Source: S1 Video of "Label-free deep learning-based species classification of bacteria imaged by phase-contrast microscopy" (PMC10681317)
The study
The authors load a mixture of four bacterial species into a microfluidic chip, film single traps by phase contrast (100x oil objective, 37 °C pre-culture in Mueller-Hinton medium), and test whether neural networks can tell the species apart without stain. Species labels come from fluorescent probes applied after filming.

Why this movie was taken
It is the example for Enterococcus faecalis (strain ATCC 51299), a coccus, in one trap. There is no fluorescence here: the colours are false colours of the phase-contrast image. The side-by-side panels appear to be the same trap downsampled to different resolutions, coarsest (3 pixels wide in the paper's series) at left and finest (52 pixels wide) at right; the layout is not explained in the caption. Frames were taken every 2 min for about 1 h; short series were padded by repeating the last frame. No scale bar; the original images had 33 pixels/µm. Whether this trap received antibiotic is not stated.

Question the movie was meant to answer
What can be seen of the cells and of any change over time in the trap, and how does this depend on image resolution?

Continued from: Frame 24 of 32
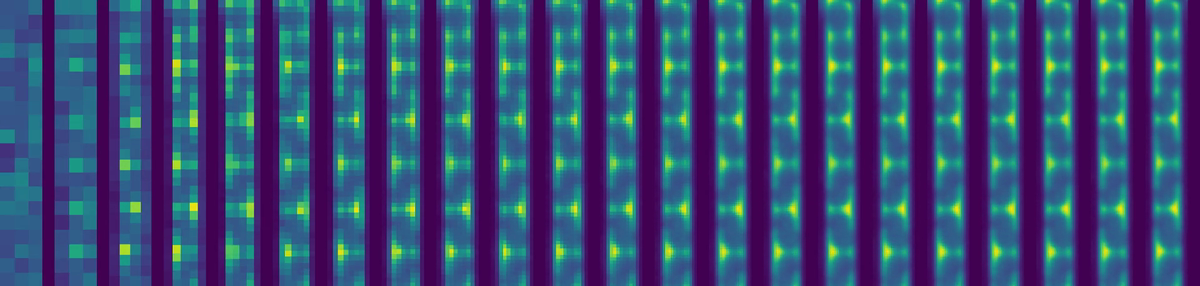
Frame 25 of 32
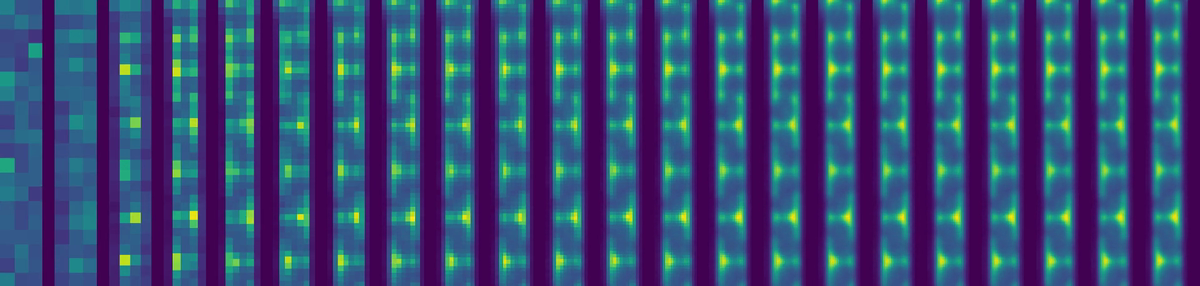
Division advances in the top cell. The pair midway along it brightens again on both sides, and the band between the spots rises to about two thirds of a junction's brightness, while the older site below stays unchanged. The constriction is probably deepening as it did at the older site earlier. In the short body below, faint wall brightening on the two sides draws more level near mid-length, so its own division site may be starting.

The cells keep growing. Sites lower in the file move progressively farther, and the stretch from the older site to the lower cell's midcell mark gains about 3% in 2 min, a doubling time near 45 min, within error of the recent estimates and with no sign of arrest. The short body gains about 4–5% and the daughter halves below it about 2–3.5%, differences too small for one interval to interpret.

The two lower midcell marks keep their strength and bright side, and the dark bodies stay oblique. The zigzag has therefore lasted about 10 min, which suggests a stable packing of daughter halves hinged at their septa and held by the trap walls. Septum closure or splitting by hydrolases could continue without altering this outline, so separation remains unproven.

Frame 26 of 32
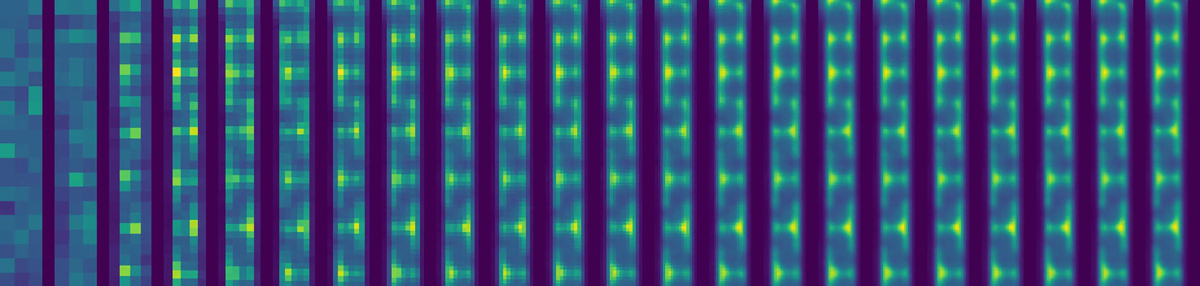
Two constrictions deepen near the closed end. The mark midway along the top cell, above the older site, is brighter on both sides and across the trap, where it now reaches over 80% of a junction's brightness. It has strengthened steadily for several frames, so this is a real second division of that cell, with two rounded halves taking shape. The short body just below, its sister from the first division, follows: its wall brightening gathers into a more level pair near mid-length, and the band between rises to over 40% of a junction. Septal wall is probably growing inward in both, with the sisters only slightly out of step.

The cells keep elongating. The short body gains about 5–6%, and the halves of the two lower dividing cells about 4–5% each. The stretch from the older site to the lower cell's midcell mark gains about 4–5%, and the last two intervals together give a doubling time near 36 min, with no arrest.

The lower midcell marks keep their alternating bright sides at junction brightness, so any splitting there stays hidden and separation remains unproven.

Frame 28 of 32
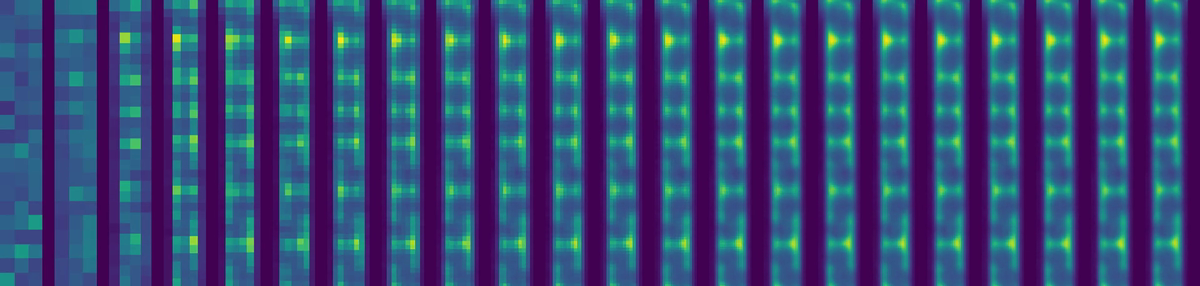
Division at the closed end runs on. The mark midway along the top cell now matches or exceeds the established junctions across the whole trap, so its second constriction has probably drawn in almost fully. It was bright on both sides after 2 min and became strongly one-sided in the next 2, as its halves probably pivoted. In the short body the midcell pair becomes compact and level, and the band between its spots rises from over 40% to about 70% of a junction's brightness, mostly in the first interval. Its length is close to that of the top cell at the same stage of its own constrictions.

Reorientation spreads: the older site, bright on one side for many frames, evens out and begins to favour the other side within 2 min. Because the top cell's mark brightened on both sides before it turned lopsided, its advance cannot be tilt alone. No separation is shown.

Growth continues. The short body gains about 9% in 4 min, part of it perhaps from straightening. The stretch from the older site to the junction between the dividing cells gains about 7%, a doubling time near 40 min. Lower marks dim together, possibly from display scaling, so this does not indicate septal change.

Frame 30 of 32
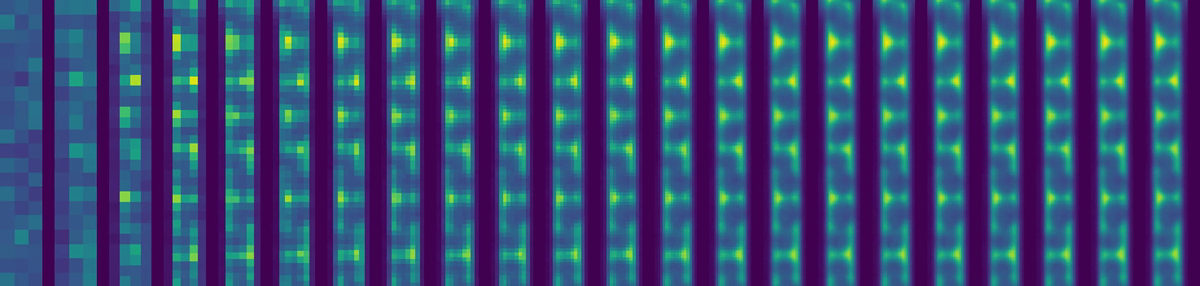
The short body now bends at its own division site. Its midcell pair, nearly level before, becomes strongly one-sided within 2 min and stays so, while the band across it brightens to match the established junctions. The older site above it is now clearly bright on the opposite side, so bright sides alternate all the way down the file, from the top cell's new site onward. The two halves have probably tilted at a constriction deep enough to act as a hinge, as in the cells below, where the tilt also came as the band neared junction brightness. Levelling of the bodies can briefly change how a notch looks, but this site had been strengthening for several frames. Separation is not shown.

The short body gains about 4% in 4 min. In the upper dividing cell, the lower half gains about 6% but the upper half only 2%, perhaps because tilting shifts apparent length. The stretch from the older site to the junction between the dividing cells gains about 4%, a slower doubling time near 65 min. With the previous 4 min it averages about 50 min, so lasting slowing is not established.

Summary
*Enterococcus faecalis* cells grow in single file. Each cell elongates, probably by adding wall near midcell, and pushes its neighbours along, so displacement accumulates toward the lower, open end and cells leave the view. The file lengthened throughout, with estimated doubling times mostly of 35–50 min (one cell followed for the whole movie averages about 43 min) and no lasting arrest up to 58 min. The last two frames repeat frame 30.

Division was gradual. The cell at the closed end constricted twice. Its first site brightened from 10 min and matched a junction by about 22 min, leaving a short sister below; a second site, faint by about 40 min, matched a junction by about 52 min. Lower down, a midcell pair appeared at 18 min, and by 26 min three neighbouring cells had them. These deepened together, and the two still followed reached about junction brightness by 40 min. From about 38 min the daughter halves lay in a zigzag, apparently hinged at these sites, while each kept elongating. The short sister's site strengthened from about 48 min, became junction-like and then lopsided by 56–58 min, completing the alternation along the file. Phase contrast could not show septum closure or splitting, so separation remains unproven even where a site looks like a junction.

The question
Partly. The finer panels clearly show growth (compare frames 1 and 8), constriction deepening to a junction-like state (frames 14, 17 and 21; top cell, frames 22 and 27) and tilted daughter halves (frames 23 and 30). They do not show a completed septum or separation, and nothing tests antibiotic exposure.

The leftmost panel carries no visible information about the cells: it matches no junction and keeps changing even when the final frames repeat. The next, only three pixels across, already registers junctions as blocks, and their drift can be followed over many frames. The third does so more clearly, as jumping blocks, but cannot tell advanced division sites from junctions and barely registers early ones. The fourth follows junctions well, with early sites as dim blocks. Intermediate panels recover midcell pairs, and finer ones add rounded poles and tilt. Beyond that, extra pixels reveal little more by eye. Without other species to compare, the movie cannot show which resolution suffices for classification.

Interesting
1. Constriction may depend on cell length. The top cell reached the same half-formed stage twice, about 34 min apart, at nearly the same length (frames 7 and 24), and its short sister reached it at a similar length near frame 27. The three lower cells did so somewhat longer (frame 17), and the long cell of frames 1–8 had only a faint mark although longer still, so length alone is not enough. Confidence is low to moderate. Track many complete cycles with labelled FtsZ at different growth rates.

2. Daughter halves pivot before proven separation, and the bright side at the older site reversed by 56 min. Septa or partly split poles may act as flexible hinges under compression. Confidence is moderate for tilting, low for septum state. Combine membrane and fluorescent D-amino acid labelling, vary trap width, and compare an *atlA* mutant.

3. Related cells may divide nearly together. The top cell and its short sister reached the same stage about 5 min apart, and three adjacent cells of unknown ancestry constricted within a few minutes of each other. Chance is not excluded. Confidence is low. Trace lineages from single founders and compare related with unrelated neighbours across many traps.

